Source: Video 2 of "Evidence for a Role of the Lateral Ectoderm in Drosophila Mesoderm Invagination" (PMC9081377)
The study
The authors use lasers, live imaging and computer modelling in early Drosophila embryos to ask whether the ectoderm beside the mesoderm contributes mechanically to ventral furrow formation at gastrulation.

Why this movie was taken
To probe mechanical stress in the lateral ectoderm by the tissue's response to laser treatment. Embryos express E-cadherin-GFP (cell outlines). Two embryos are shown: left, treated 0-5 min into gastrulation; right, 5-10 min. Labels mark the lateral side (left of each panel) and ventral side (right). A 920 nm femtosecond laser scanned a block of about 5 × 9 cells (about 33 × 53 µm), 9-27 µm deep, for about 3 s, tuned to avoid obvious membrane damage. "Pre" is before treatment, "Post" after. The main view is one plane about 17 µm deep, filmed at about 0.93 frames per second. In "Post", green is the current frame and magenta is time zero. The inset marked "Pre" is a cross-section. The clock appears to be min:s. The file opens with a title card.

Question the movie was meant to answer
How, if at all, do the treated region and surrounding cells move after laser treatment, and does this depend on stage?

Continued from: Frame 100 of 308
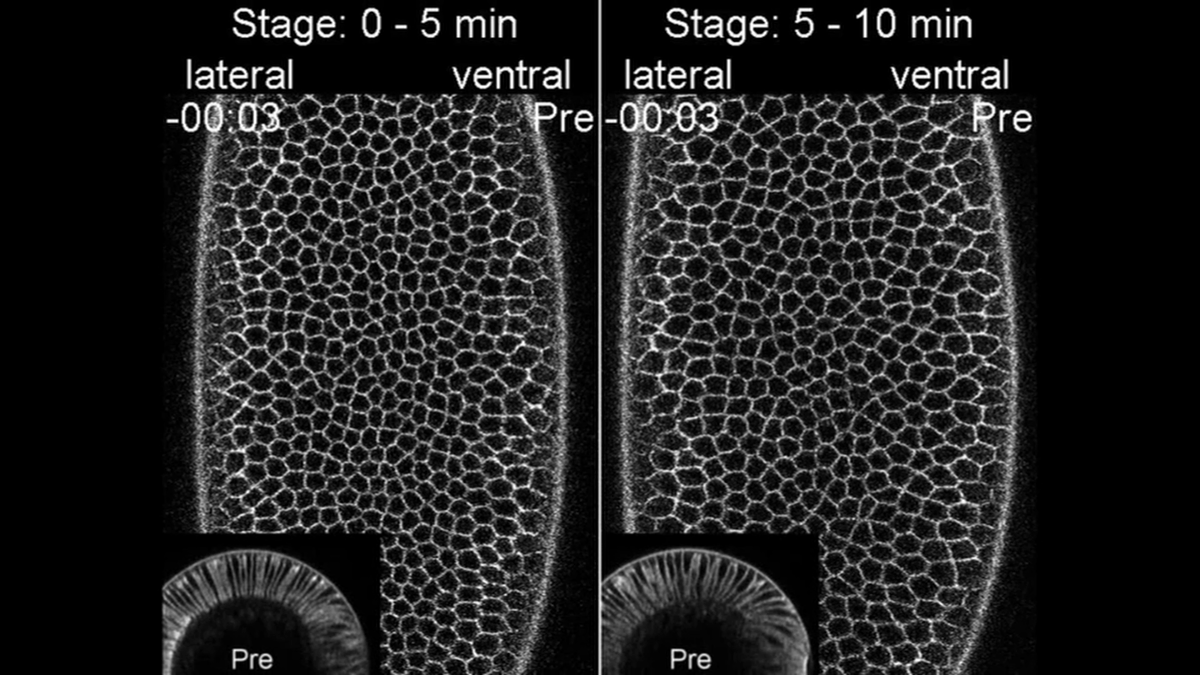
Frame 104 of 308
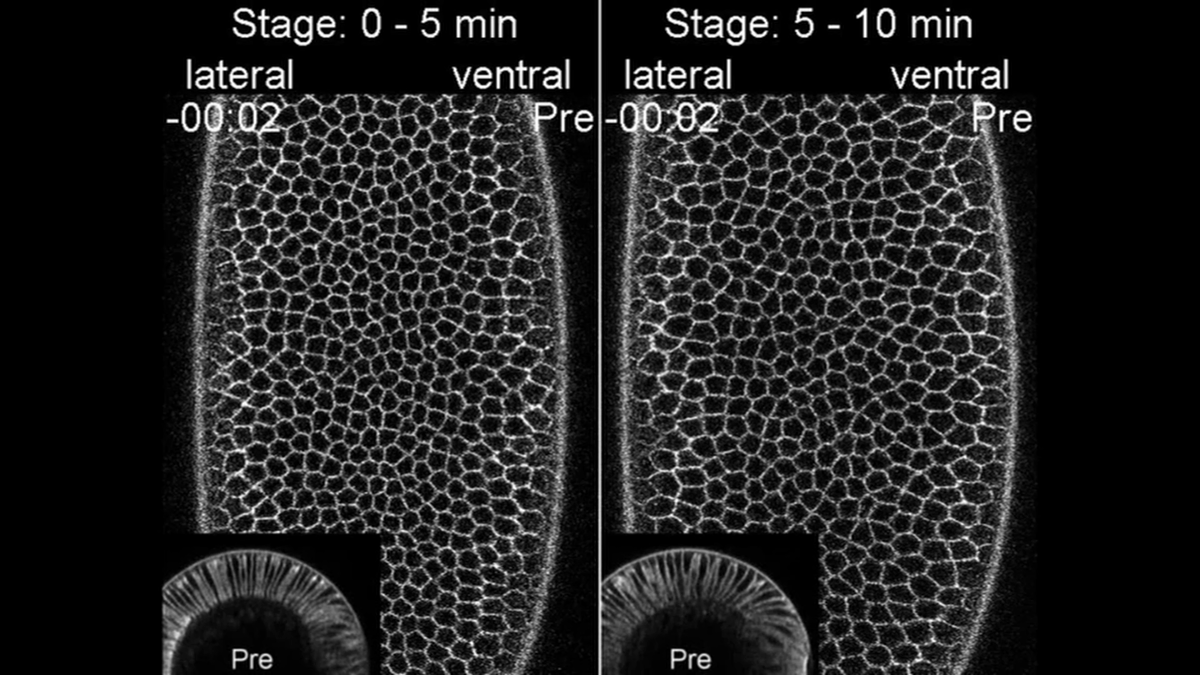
Neither ectoderm visibly leaves its near-balanced state by 2 s before time zero. The central columns keep their neighbours, and no block narrows, spreads or shifts ventrally in either embryo. In the younger embryo, the marginal profiles on the ventral side that looked rounder and more complete a second ago now look more open or broken. Such a quick reversal, without matching movement of the cells just inside, strengthens the view that the cutting depth through these sloping columns varies slightly and that the cells are not being pushed or pulled.

The sheet is still labelled "Pre" and shows no localized disruption, so the roughly 3 s scan has yet to leave a mark. If it runs without being filmed, the first part of any stress release will be unseen as movement. These last untouched positions then matter, because a comparison with them could still recover a jump made during the scan. The sign of the stress remains untested.

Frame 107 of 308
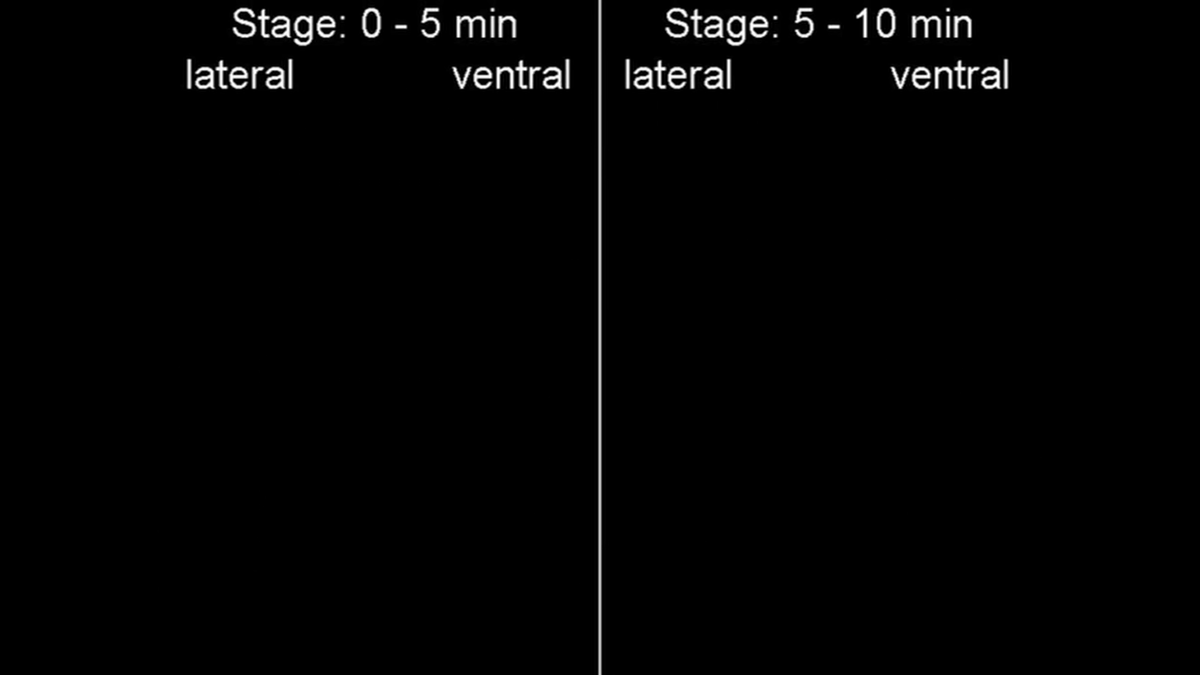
The ectoderm cannot be followed across this interval: both embryos, their cross-sections and the clock vanish together, so the blank is a break in the recording, not loss of cells or of E-cadherin-GFP. It comes between the last "Pre" images and time zero, which supports the earlier suggestion that treatment falls in a gap the movie does not show.

During that gap the femtosecond pulses probably disrupt the cortical cytoskeleton in the shafts of the treated columns. Multiphoton absorption is largely confined to the focus, so scanning from 9 to 27 µm deep should mostly spare the apical junctions above. Weakened shafts would no longer balance their neighbours' push or pull, and movement could start while the roughly 3 s scan is still running. The first "Post" image may therefore show a partly relaxed tissue, and displacement from time zero would then be a minimum estimate. The sign of the stress is still unknown.

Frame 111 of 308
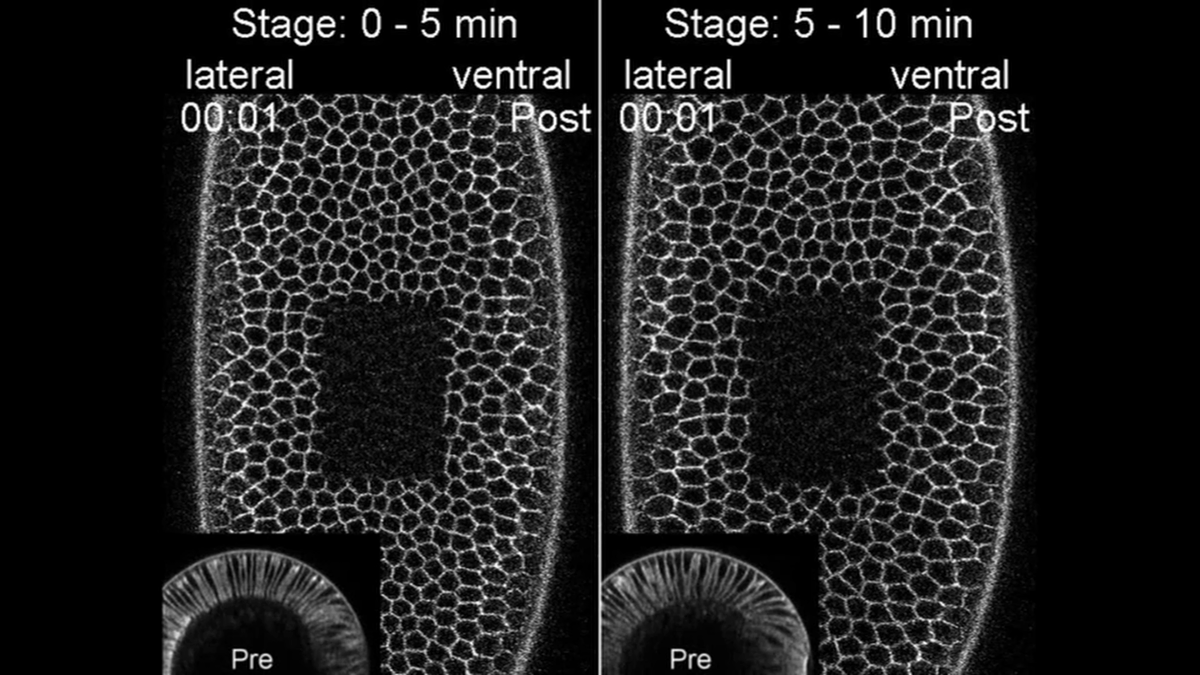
The older ectoderm has already closed in on the treated block while the laser was scanning. Compared with the last "Pre" image, its neighbouring columns sit nearer the block on every side: about 0.3 µm from the lateral and ventral sides and 0.1-0.2 µm at the two ends along the body axis. Before treatment they moved only about a tenth of a micrometre in 9 s, so this is a jump, and its direction suits columns pushing into suddenly weakened shafts. The younger sheet does not do this. Its columns at the two ends have shifted about 0.2-0.3 µm away from the block and its flanks have hardly moved, which could be weak tension along the body axis or slight swelling of the treated cells.

The block has lost most of its E-cadherin-GFP signal, so treatment did fall in the unrecorded gap, while the clock went from 2 s before to 1 s after time zero. A barely detectable trace still matches the cell outlines seen before treatment, which points to bleached GFP in surviving membranes. The dark area follows the scanned volume and its border cuts through individual columns.

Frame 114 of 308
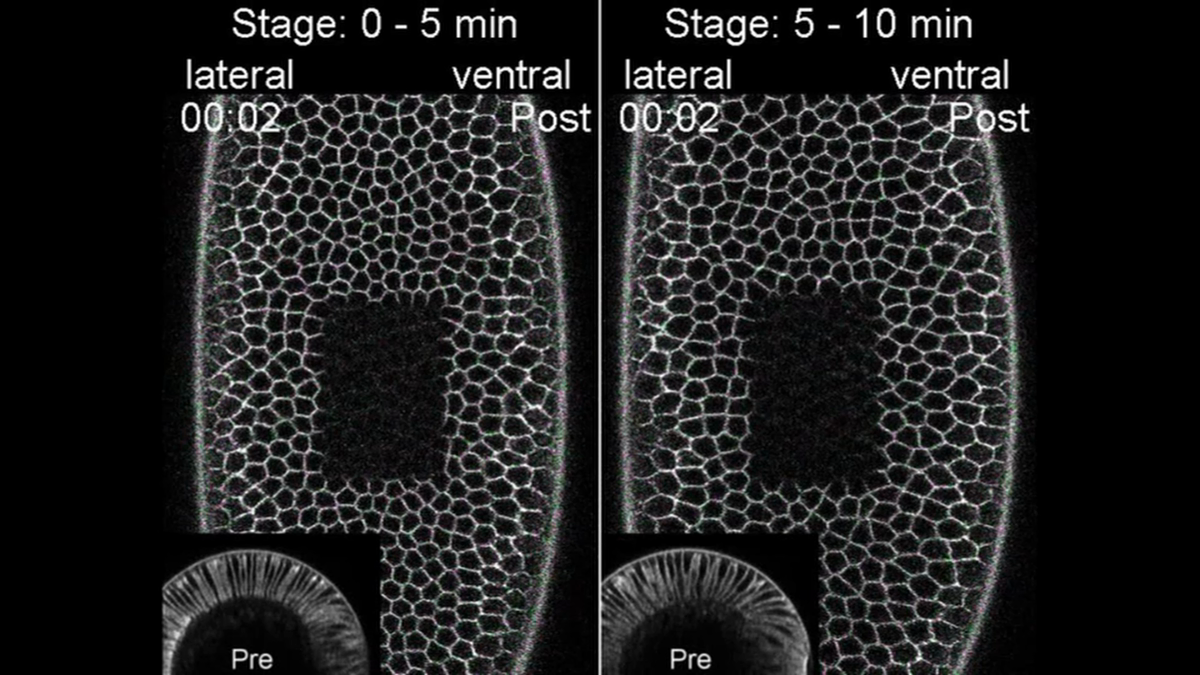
The columns around the treated block barely move in this next second. In both embryos the E-cadherin-GFP outlines still overlap their time-zero positions almost everywhere, offsets stay below about 0.1 µm, and the border stubs keep their places. The quick step made during the scan is therefore not continuing at the same pace in either embryo.

A fast step followed by little movement is what a tissue with an elastic and a viscous part would do: some stored strain is released at once, and the rest must drag cytoplasm and columns still attached above and below. In other work, cuts through the apical actomyosin of lateral cells recoil outward and finish in under a second (PMC4846315). Such a brief recoil here would be over before the first image, but the older columns ended nearer the block, not farther away, so outward release did not dominate at this depth. The small outward shift at the ends of the younger block leaves weak tension possible there.

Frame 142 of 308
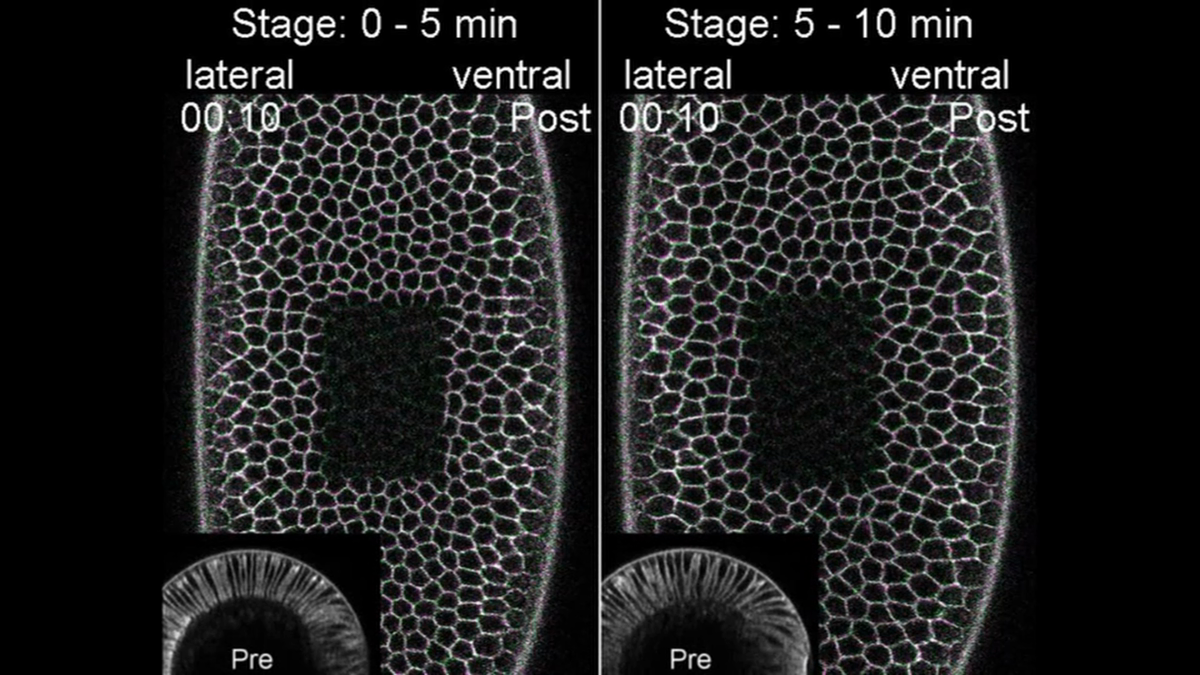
The two ectoderms now move in opposite senses around the treated block. In the older embryo, columns on all four sides creep inward over these 8 s, by about 0.2 µm from the lateral side and roughly 0.1 µm from the ventral side and each end. They continue in the direction they took during the scan, as compressed neighbours pushing into weakened shafts against viscous drag would. In the younger embryo, columns at one end move away by almost 0.3 µm and those at the other end and lateral side by about 0.1 µm. The younger block therefore opens slightly, which does not suggest compression. Weak tension along the body axis or swelling of the treated cells could do it.

The block regains a little E-cadherin-GFP signal in both embryos, including weak traces of outline. Unbleached protein probably spreads along each cell's lateral membranes from above and below the scanned depth, and at the border from unbleached stretches of the same cells, as new synthesis would be too slow.

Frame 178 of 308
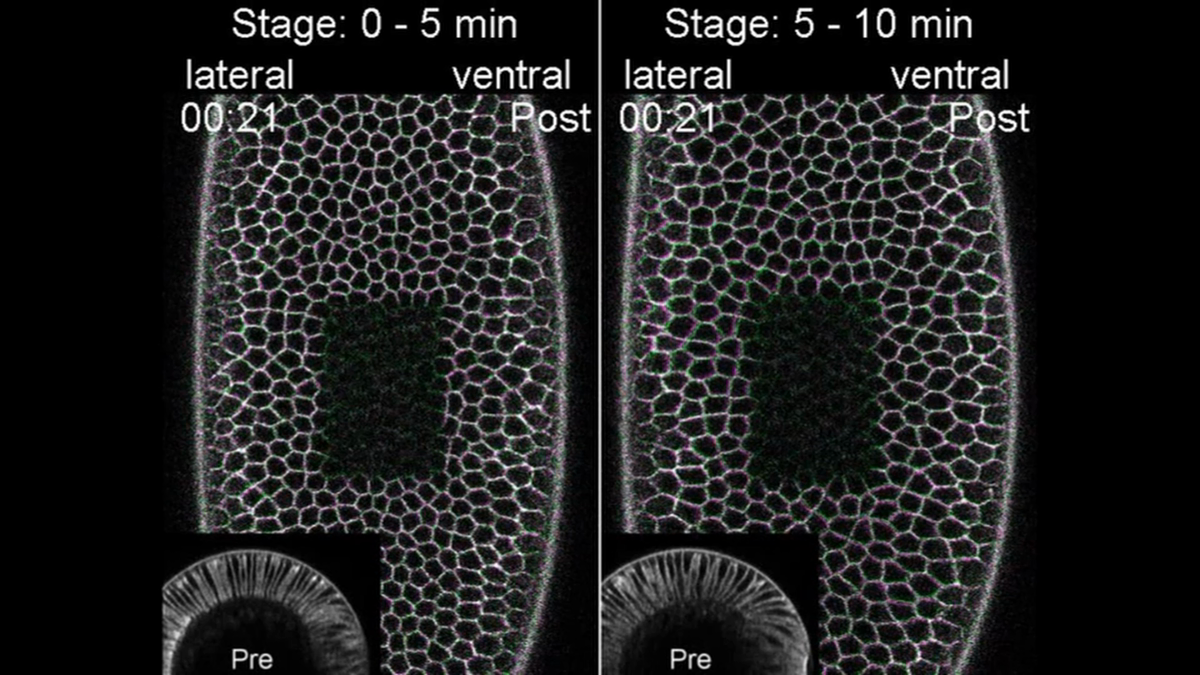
The older ectoderm keeps closing on the treated block from all sides. By 21 s its lateral columns have moved about 0.4 µm inward from time zero, those at both ends about 0.3 µm, and the ventral ones about 0.1 µm. Ventral drift would carry lateral and ventral columns the same way and would not bring the two ends together, so drift alone cannot explain this. Compressed columns easing into softened shafts can. The younger embryo shows no such closure: columns at one end still sit about 0.2 µm away from the block but have begun to come back, and the other sides lie within 0.1 µm of where they started.

E-cadherin-GFP returns at a similar, slow pace in both blocks, slightly faster just inside the border. Some apparent narrowing there is recovering fluorescence, but the movement of intact columns outside is separate evidence. Active wound contraction is becoming possible at this time, although no contractile ring is apparent, myosin is unlabelled, and the younger embryo had the same treatment without closing.

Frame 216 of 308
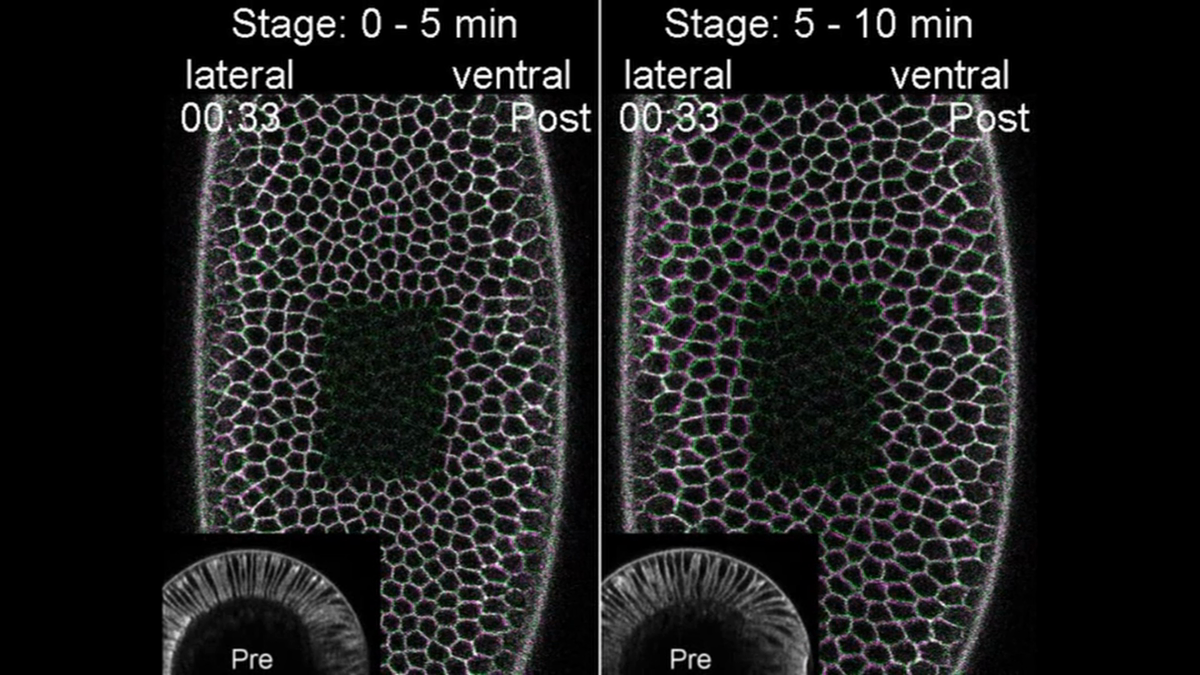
The older ectoderm has now closed in by more than half a micrometre on three sides of the block. By 33 s its lateral columns and both ends have moved 0.5-0.6 µm inward from time zero, and its ventral columns 0.1-0.2 µm back toward it. The movement is strongest beside the block: lateral columns level with its middle shift about 0.6-0.8 µm, whereas those 30-40 µm away along the body axis move 0.1-0.4 µm. A sheet merely drifting ventrally would not converge on one place, so relief of compression into softened shafts is the better reading.

The ventral side lags, probably because those columns also feel the normal ventral movement of gastrulation, which opposes their return. They were already drifting ventrally by about 0.1 µm in the 9 s before treatment. In the younger embryo the early opening has mostly closed again, and no side lies more than about 0.2 µm from time zero. Active contraction could add to the older response this late, but the step during the scan came too early for it.

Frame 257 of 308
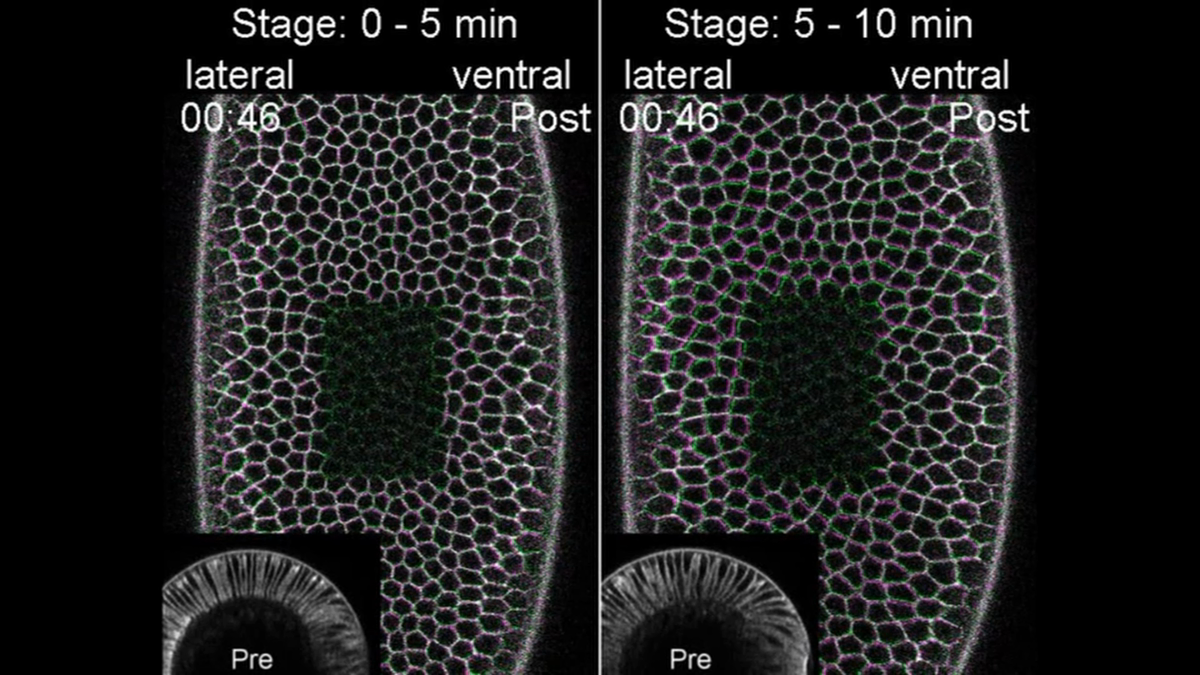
The treated columns are probably still present as separate cells. By 46 s the weak E-cadherin-GFP signal in the block resolves into a faint mesh of outlines, clearest at the rim, in both embryos. This strengthens the case for bleaching over membrane loss, though it says nothing about whether the cortex has regained stiffness.

Around the older block, the lateral columns and those at both ends have now moved 0.7-0.9 µm inward from time zero. The ventral columns remain only about 0.1 µm nearer. In the younger embryo, one end and the ventral side have come about 0.2 µm toward the block, while the other end and the lateral side are back near their starting places. No neighbours exchange, no cells pile up at the border and no side of the older block recoils.

Inward movement from three sides, slowing at one end, fits stored compression relaxing against viscous resistance. The weak ventral response still suggests ventral drift added on top, and active contraction may contribute this late. With one embryo per stage, the larger shift does not by itself prove greater stress at the later stage.

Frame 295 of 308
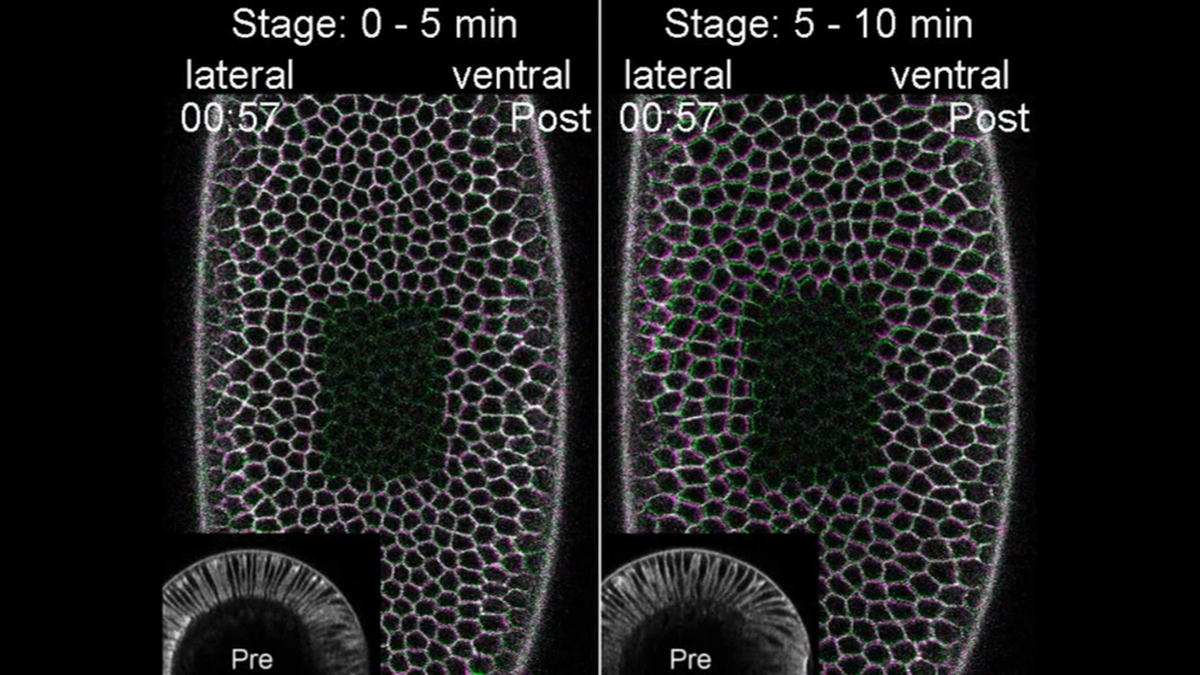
The older ectoderm is still creeping toward the treated block from its lateral side. By 57 s these columns have moved about 1 µm from time zero, roughly a sixth of a cell width, built up gradually on top of the step made during the scan. The two ends have come in about 0.9 and 0.7 µm, and the latter has stopped advancing. The ventral columns, which had moved slightly toward the block, are back near their time-zero positions, so a ventral movement is now taking over there. In the younger embryo, both ends and the ventral side lie 0.2-0.3 µm inward of time zero, largely undoing the early opening at the ends.

The ends stalling while the lateral side continues separates two motions: convergence that is running down, and ventral flow of the sheet. From other work, lateral cells begin to shift ventrally at about 6 min (PMC4846315), within this embryo's stage. Some of the later lateral movement is probably that flow. The faint E-cadherin-GFP mesh persists inside both blocks, so the weakened columns still appear to hold together.

